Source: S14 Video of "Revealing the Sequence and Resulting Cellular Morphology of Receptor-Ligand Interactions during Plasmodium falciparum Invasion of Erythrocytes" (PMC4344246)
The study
The authors film live Plasmodium falciparum merozoites (the stage that infects red blood cells) meeting human erythrocytes in culture, block individual parasite-host interactions, and follow the behaviour of the parasites and the shape of the erythrocytes.

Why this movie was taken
It is part of the calcium imaging. Erythrocytes were loaded with Fluo-4 AM (green, brighter when calcium rises); the parasites, strain 3D7, were not loaded with dye. No blocking treatment is stated. Purified late schizonts (parasites about to release merozoites) were added, and alternating brightfield and fluorescence images were recorded from schizont rupture, at 37 °C. Left: brightfield, white clock. Right: green fluorescence, apparently overlaid on brightfield, green clock. The two images are not simultaneous: the right clock runs about 1.35 s later. 32 frames, about 2.5 s apart, covering about 80 s. No scale bar.

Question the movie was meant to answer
Does the calcium signal change when merozoites interact with erythrocytes, and if so where, when, and how does it relate in time to parasite behaviour and erythrocyte shape?

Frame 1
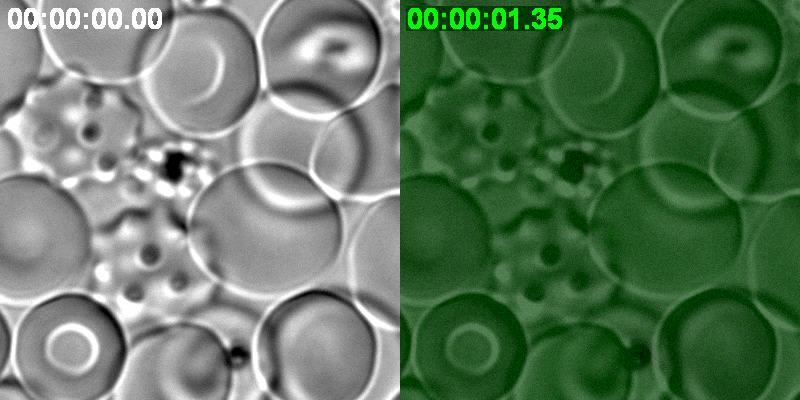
A schizont is releasing its merozoites among Fluo-4-loaded erythrocytes: its black haemozoin, the crystallised waste of haemoglobin digestion, lies within a tight cluster of bright, merozoite-sized bodies with no clear host-cell outline around them. The cluster has barely dispersed, so this is probably the very start of egress.

Each freed merozoite has only minutes to infect. From other work, it attaches weakly and deforms the erythrocyte, reorients its apex, and secretes adhesins, including the Rh5 complex that binds basigin. AMA1–RON2 then forms the tight junction through which its actomyosin motor drives entry, and the erythrocyte often crenates afterwards. Because only the erythrocytes carry dye, the movie can ask whether calcium appears at the contact site, and whether before entry or with later shape change.

The large smooth erythrocyte touching the cluster is an obvious candidate target. Small dark spots along its near edge could be attached merozoites, but one frame cannot establish that. Its Fluo-4 signal is low and fairly even, with no convincing focal rise, as in its neighbours, giving a resting baseline. Two erythrocytes beside the schizont are already spiky echinocytes; their crenation therefore predates the recorded release and cannot be credited to these merozoites.

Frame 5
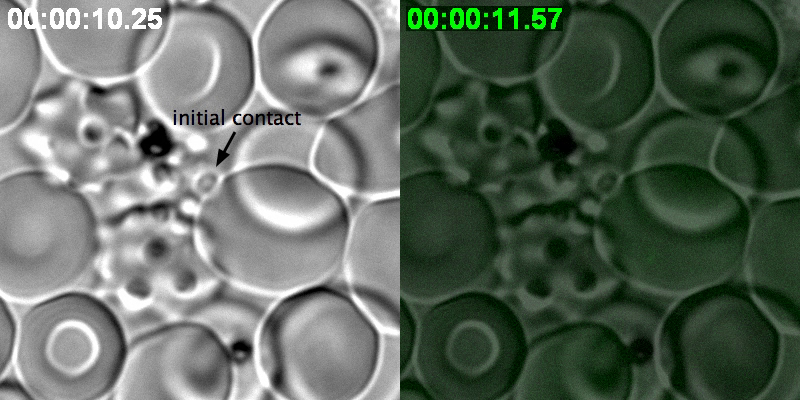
The schizont finishes egress and its merozoites reach a host. The cluster holds together until 2.73 s, then has burst apart by 5.26 s, with the haemozoin thrown against the upper echinocyte. In other work, the infected cell's membrane curls outward and expels merozoites elastically; such a release probably carries these non-swimming cells to nearby erythrocytes.

By 7.71 s parasites crowd the large erythrocyte, and at 10.25 s the authors mark one merozoite's initial contact on its rim. The membrane beside it looks slightly flattened, perhaps an early, weak deformation; reorientation and entry are not yet evident.

This erythrocyte shows no focal Fluo-4 rise at the contact 1.3 s later, so touching alone has not produced a detectable calcium signal. The dimming spans cells and background alike, so it is not a calcium fall.

The dark edge spots I suggested might be attached merozoites were there before dispersal and barely move, so they are probably not from this release.

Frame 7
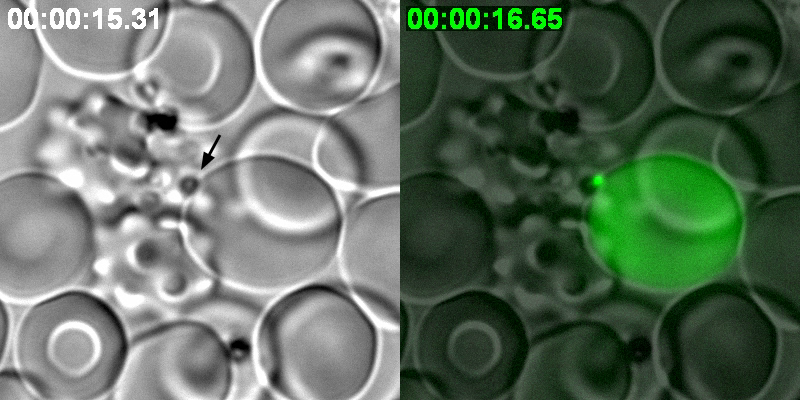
The contacted erythrocyte now undergoes a strong calcium rise that starts on the merozoite's side, probably because the parasite has opened a calcium path where it is attached. The authors mark deformation starting at 12.78 s, when the merozoite sits in a rim drawn out around it. Fluo-4 is still at baseline at 11.57 s; at 14.10 s a spot shines at the merozoite and the whole cell is raised but uneven, about 1.6 times brighter next to the parasite than at the far side. By 16.65 s the cell is brighter and nearly uniform. Diffusion should flatten such a gradient within seconds, so the rise had probably begun only shortly before 14.10 s, around or just after the start of deformation.

By 16.65 s the spot lies on the host side of the parasite. The parasites carry no dye, so it is probably host Fluo-4 at the interface or leaking into the parasite's apex, as proposed from lattice light-sheet imaging (PMC8206130). Erythrocytes lack large calcium stores, so external calcium is the likely source of the cell-wide rise, perhaps through an Rh5–basigin-dependent opening. Stretch-activated channels are an alternative, but would have to act mainly near the parasite.

Neighbours stay dim, arguing against a general release effect. The merozoite remains outside and the host uncrenated, so the signal precedes visible entry and echinocytosis.

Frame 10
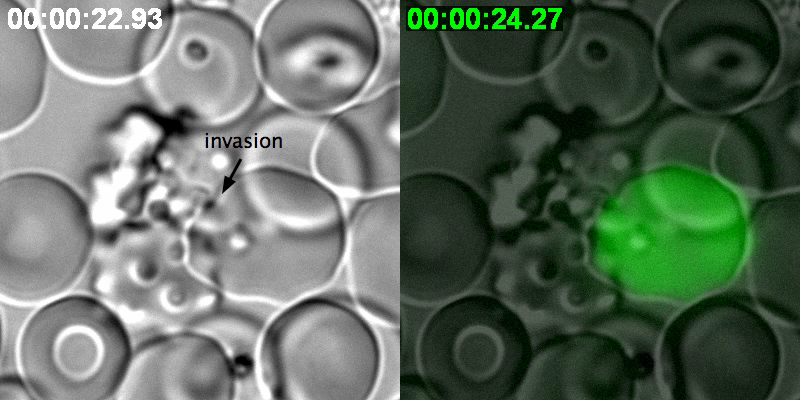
The merozoite now passes from attachment to entry, and the calcium spot goes in with it. The authors mark deformation as ending at 20.39 s, when the parasite rests as a round body on a smooth rim, and invasion at 22.93 s, when that body is replaced by a small dark point where the host membrane puckers inward. Deformation thus lasted about 8 s. In other work, AMA1–RON2 tight-junction assembly falls in this pause before the motor engages, so the junction has probably just formed.

The interface Fluo-4 spot is still bright on the rim at 21.73 s; at 24.27 s it is much weaker but still present, just inside the rim at the pucker. It therefore marks the part of the parasite that enters first, as expected of the apex. The cell-wide signal stays high and even after deformation subsides, so calcium does not track membrane bending, though slow extrusion could explain this. Calcium clearly preceded entry; lattice light-sheet imaging likewise puts the spot at the parasite's apex during the last membrane recoil, before internalisation (PMC8206130).

A second merozoite-sized body lies over this host, possibly contributing. Another overlies the upper erythrocyte, which stays dim: proximity alone is insufficient. The host's near and lower edges have become slightly uneven, but it has not crenated.

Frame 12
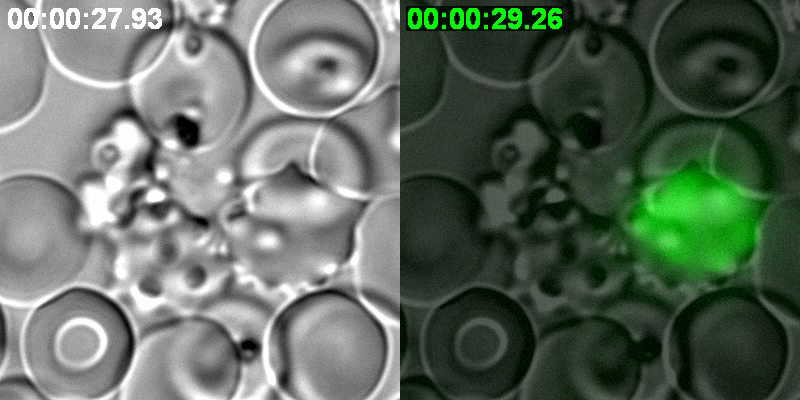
The invaded erythrocyte now begins echinocytosis, losing its smooth disc shape within about 2.5 s of marked invasion. The authors mark the start at 25.48 s, when its rim is wavy; by 27.93 s the cell has drawn in from the schizont remnants, its far rim is peaked and its lower edge carries short spicules. The uneven edges noted at 22.93 s may have been the first hint.

Fluo-4 was raised by 14.10 s, so calcium preceded marked crenation by about 11 s. That order fits calcium acting on membrane lipids, through scrambling, or on the cytoskeleton, but does not prove it. Potassium and water loss through Gardos channels is often proposed, yet blocking these channels did not stop merozoite-induced echinocytosis (PMC8206130). In the same work, cytochalasin-blocked merozoites still triggered it, so entry itself is not required.

Fluo-4 stays high but becomes patchy, probably because the folding cell varies in thickness; shrinkage may also concentrate dye. A small rounded body remains at the entry site, so entry may be incomplete. The upper erythrocyte, now overlain by haemozoin, stays dim and smooth.

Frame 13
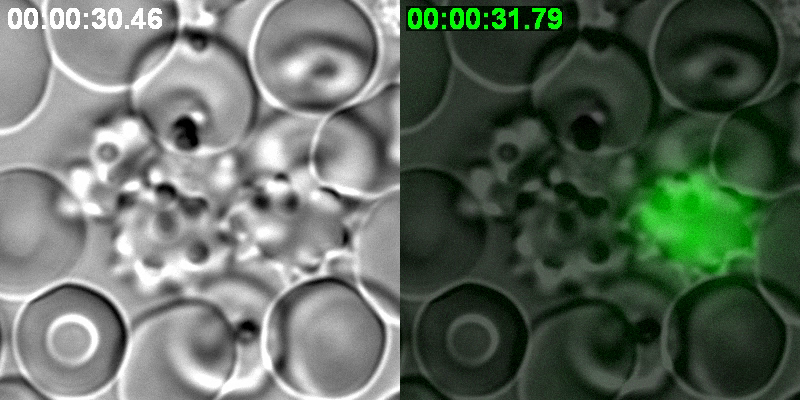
The invaded erythrocyte goes from a wavy, peaked outline to a full echinocyte in one 2.5 s interval, about 5 s after the marked start of crenation. By 30.46 s knobs cover its face as well as its rim, and its fluorescent footprint has shrunk by at least 30% since marked invasion. The change is cell-wide rather than centred on the entry site, as expected if a diffusible signal such as calcium acts on the whole membrane and skeleton. Lipid redistribution and skeletal change are the likelier routes, since blocking Gardos channels does not prevent this crenation in other work (PMC8206130); the frames cannot separate them.

Fluo-4 per unit area remains as high as before crenation, now mottled as the cell folds. Dark round spots appear on its face. They resemble end-on spicules on the adjacent old echinocyte, so they are probably spicules, though attached merozoites are possible. That old echinocyte stays dim, so crenated shape alone does not produce a strong signal, although its dye loading and calcium history are unknown.

The parasite can no longer be told from the knobs, so completion of entry cannot be judged.

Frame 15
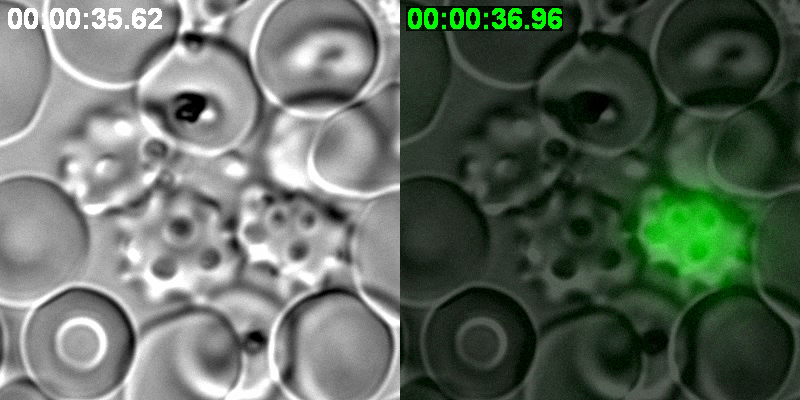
The invaded erythrocyte settles from an irregular, knobbly cell into a more ordered echinocyte, about 10 s after crenation was marked as starting. By 33.09 s a new round knob stands on its previously smoother face, and by 35.62 s several are well spaced there, with short projections around a compact rim. This spacing strengthens the reading that the dark spots are spicules rather than attached merozoites. It is the pattern expected when the outer lipid leaflet outgrows the inner one and the spectrin skeleton resists bending, though the movie measures neither.

Fluo-4 stays high to 36.96 s, about 23 s after it was first seen raised, so calcium has not been cleared promptly. Probably entry is outpacing the calcium pump, or extrusion is slow; dye concentrated by shrinkage could also hold the signal up, since brightness per area is steady while the cell's total signal has dropped by roughly a fifth during crenation. Fluo-4 is not reduced over the central knob and may be slightly higher there, as expected of a spicule filled with host cytosol.

The upper erythrocyte remains smooth and dim despite the haemozoin over it. By 35.62 s a round, merozoite-sized body sits at the edge of the upper old echinocyte, which also stays dim, so the response is still confined to one host.

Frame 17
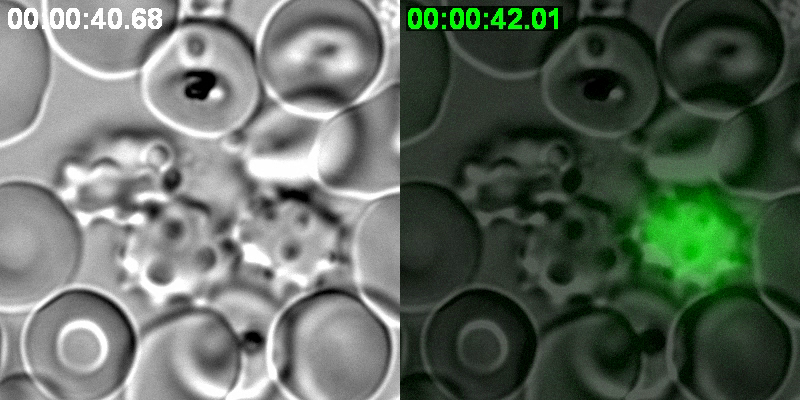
The invaded erythrocyte holds its echinocyte shape with calcium still raised, about 15 s after crenation was marked. Its spicules are not fixed: the upper pair on its face fade by 40.68 s while a lower one persists, and the outline becomes slightly rounder. The cell may be rolling, or its skeleton and membrane may still be adjusting; progressive water loss is a guess. Fluo-4 stays strong to 42.01 s, about 28 s after first being seen raised, with no clear decay, so extrusion has not yet restored baseline.

The upper erythrocyte loses a dent in its flank by 38.15 s, and a merozoite-sized body at its far rim comes to lie over its face. This could be brief parasite-driven deformation or the cell turning. It stays dim, so contact, if that is what this is, still produces no detectable calcium rise there.

The old echinocyte below it tilts into a narrower profile, also without a Fluo-4 rise.

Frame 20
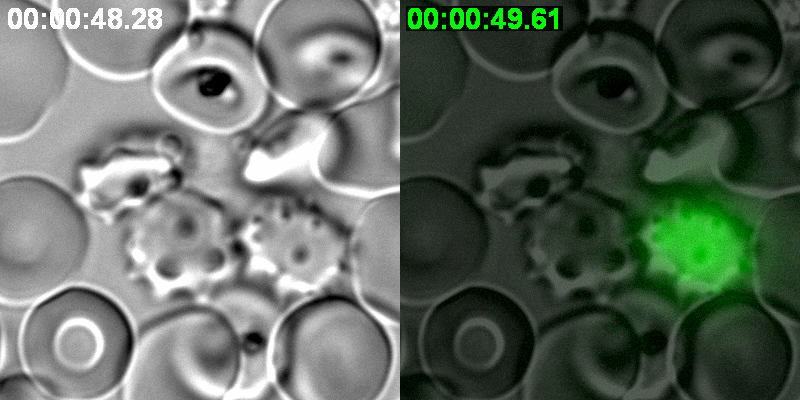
The invaded erythrocyte remains an echinocyte, about 23 s after crenation was marked, and its calcium shows no clear recovery. Fluo-4 is still strong at 49.61 s, about 35 s after it was first seen raised, so any extrusion is slow, is balanced by continued entry, or is masked by dye concentrated through shrinkage.

Its spicules are now smaller and more evenly set around the rim. The upper pair I described as fading can be followed as they shift toward the rim by 48.28 s, while the central one persists, so slight rolling explains them better than retraction.

On the upper erythrocyte, the merozoite-sized body goes from the face to beyond the far rim as the cell shifts and becomes more oval, while haemozoin travels with the cell. The body therefore probably lay over or loosely touched this host; no entry is visible, and Fluo-4 stays low.

The old echinocytes also stay dim, although the upper one tumbles repeatedly, so motion alone does not raise the signal.

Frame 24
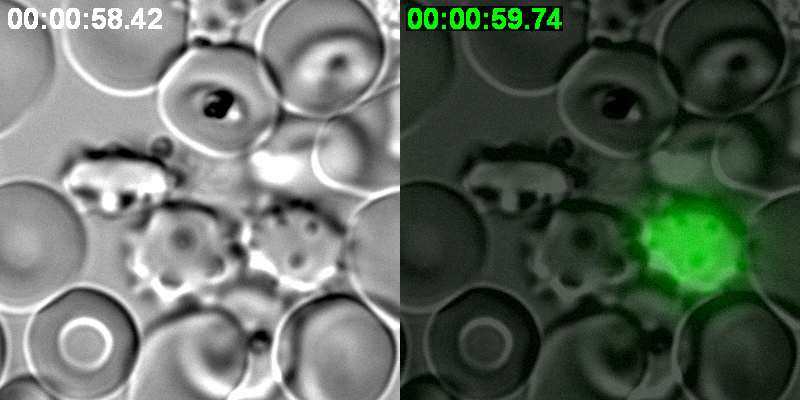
The invaded erythrocyte stays crenated with calcium still raised, about 33 s after crenation was marked. Fluo-4 remains strong at 59.74 s, some 46 s after it was first seen raised, so the response is sustained well beyond the roughly 8 s deformation. That favours continuing calcium entry or slow removal over a brief pulse at attachment, although dye concentrated by shrinkage could still mask a partial fall. Its spicules shift only slightly and the central knob persists, so the shape is now near a steady state. Parasite entry still cannot be followed among them.

A neighbouring erythrocyte above it narrows to an edge-on profile by 53.35 s, then turns broader again. A merozoite-sized body lies near its tip and is lost from view where it meets the upper erythrocyte. Neither cell crenates or shows a clear Fluo-4 rise; the tilting cell's paleness matches its brightfield contrast. The upper erythrocyte carries its haemozoin along as it shifts, suggesting the residue is stuck to it.

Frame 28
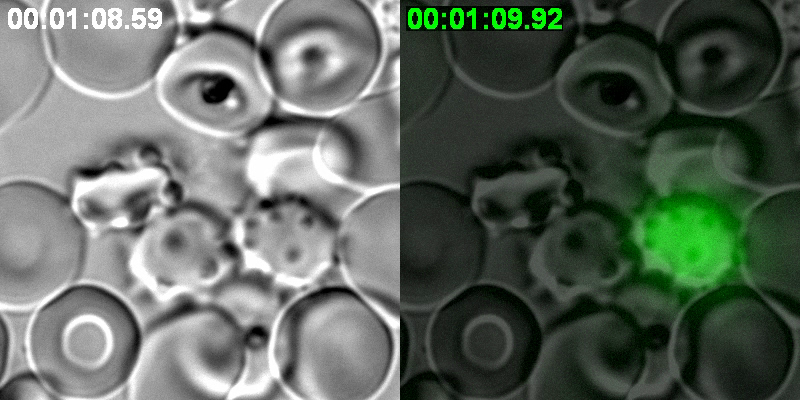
The invaded erythrocyte stays a calcium-loaded echinocyte, about 43 s after crenation was marked, with no sign of recovery. Fluo-4 is still strong at 69.92 s, some 56 s after it was first seen raised, and shows no decline beyond frame-to-frame variation. The cell's outline becomes rounder and its spicules look finer, with several small knobs near its upper rim and the central one persisting. In other echinocytes, continued membrane imbalance or water loss gives smaller, closer-set spicules on a rounder body, so slow progression is plausible, though slight rolling could look the same. Recovery in other work takes minutes (PMC8206130), longer than this movie.

The upper old echinocyte tumbles again and keeps the round bodies at its edge, one standing clear of the outline at 58.42 s and two at 66.06 s. They match the marked merozoite in size and ring-like contrast, so they are probably attached merozoites, although spicules turned into profile remain possible; the cell stays dim, so attachment to it, if that is what this is, raises no detectable calcium. The upper erythrocyte keeps its haemozoin and changes outline slightly, but neither it nor the tilting neighbour crenates. The faint glow over that neighbour, beside the bright host, is probably spilled light, so the calcium response remains confined to one cell.

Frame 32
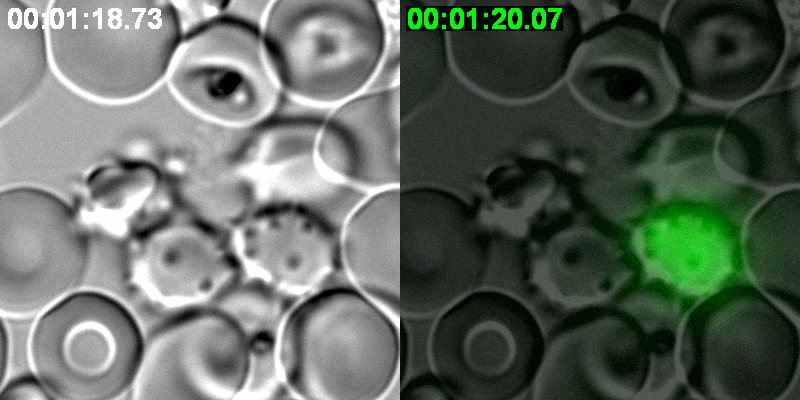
The invaded erythrocyte ends the movie still crenated and calcium-loaded, about 53 s after crenation was marked. Fluo-4 remains strong at 80.07 s, some 66 s after it was first seen raised. Its small spicules stay evenly set, with the central knob in place, so the shape is near steady state; neither recovery nor an internalised parasite can be seen.

The upper old echinocyte keeps tumbling, and bright round bodies at its edge stay with it as it turns, so they are probably attached merozoites, though out-of-focus spicules are not excluded. A faint, smooth-edged body appears beside it by 76.20 s, perhaps an emptied ghost or a cell out of focus. Neither shows a Fluo-4 rise, and the haemozoin-bearing erythrocyte stays smooth and dim.

In this one event, then, calcium rose around the start of deformation, first on the parasite's side and with a spot at the parasite, before visible entry and crenation. The spot followed the parasite to the entry point, while the cell-wide signal outlasted both deformation and the marked invasion. That order and origin suit an opening at the attached apex, but without blockers the movie cannot identify the pathway.

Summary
A schizont releases non-motile merozoites among erythrocytes, and one merozoite turns a neighbouring host from a quiet disc into a calcium-loaded echinocyte. The cluster bursts between 2.73 and 5.26 s, and the authors mark contact at 10.25 s. The host's Fluo-4 is still at baseline at 11.57 s; at 14.10 s there is a spot at the parasite and a cell-wide rise about 1.6 times stronger on the parasite's side than at the far side, which is nearly even by 16.65 s. Deformation is marked from 12.78 to 20.39 s and invasion at 22.93 s; a weak spot is still present at the entry point at 24.27 s. This suits an apical opening, probably Rh5–basigin-dependent, followed by the AMA1–RON2 junction and motor-driven entry, although none of these molecules is visible here. Crenation is marked at 25.48 s and the cell is a full echinocyte by 30.46 s, plausibly through lipid rearrangement and skeletal change; water loss through Gardos channels is less likely to drive it, because blocking them did not prevent it in other work (PMC8206130). Its spicules then become smaller and more regular, and calcium stays raised to 80.07 s. Neighbours stay dim. Completed entry cannot be confirmed among the spicules.

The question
Yes for this one erythrocyte. Where: at a spot on the merozoite, and through the whole host, spreading from the parasite's side. When: Fluo-4 is at baseline at 11.57 s, raised at 14.10 s and near its plateau at 16.65 s. The rise therefore follows contact, precedes marked invasion by about 9 s and crenation by about 11 s, and outlasts both deformation and marked invasion. The gradient suggests it began only shortly before 14.10 s, around or just after the start of deformation, but the 2.5 s sampling cannot settle that order, or spot against spread. In the same study's R1-peptide movie, a spot appears one frame, about 2.7 s, before the cell-wide rise, and the host then crenates. The spot here is real fluorescence rather than a bright body in the brightfield, but its exact place on the parasite is uncertain because the overlaid brightfield was taken about 1.35 s earlier. One unblocked event cannot establish cause or pathway.

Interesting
First, calcium stays raised for about 66 s, although deformation lasts about 8 s. The total signal falls by about a fifth as the cell crenates and compacts, then holds nearly steady from 34 s to the end. Entry may continue, or the calcium pump may be overwhelmed. I am confident of the bright signal, but not of the concentration, since shrinkage concentrates dye. Ratiometric imaging, with external calcium chelated after the rise, would separate these.

Second, the old echinocytes are crenated from the start yet stay dim. Spiky shape may persist after calcium recovers, or arise without it; poor dye loading is possible, since resting cells barely differ from the background. Confidence is moderate. Ionophore could check loading, and longer recordings could follow calcium and shape through recovery.

Third, the upper erythrocyte has a merozoite-sized body over it and carries haemozoin, and the upper old echinocyte carries probable attached merozoites, but neither brightens. Productive apical engagement, rather than proximity or attachment, may be required. Confidence is low, because contact is unproven. Labelled merozoites imaged in three dimensions, scored for apical orientation with and without Rh5–basigin blockade, would test this.

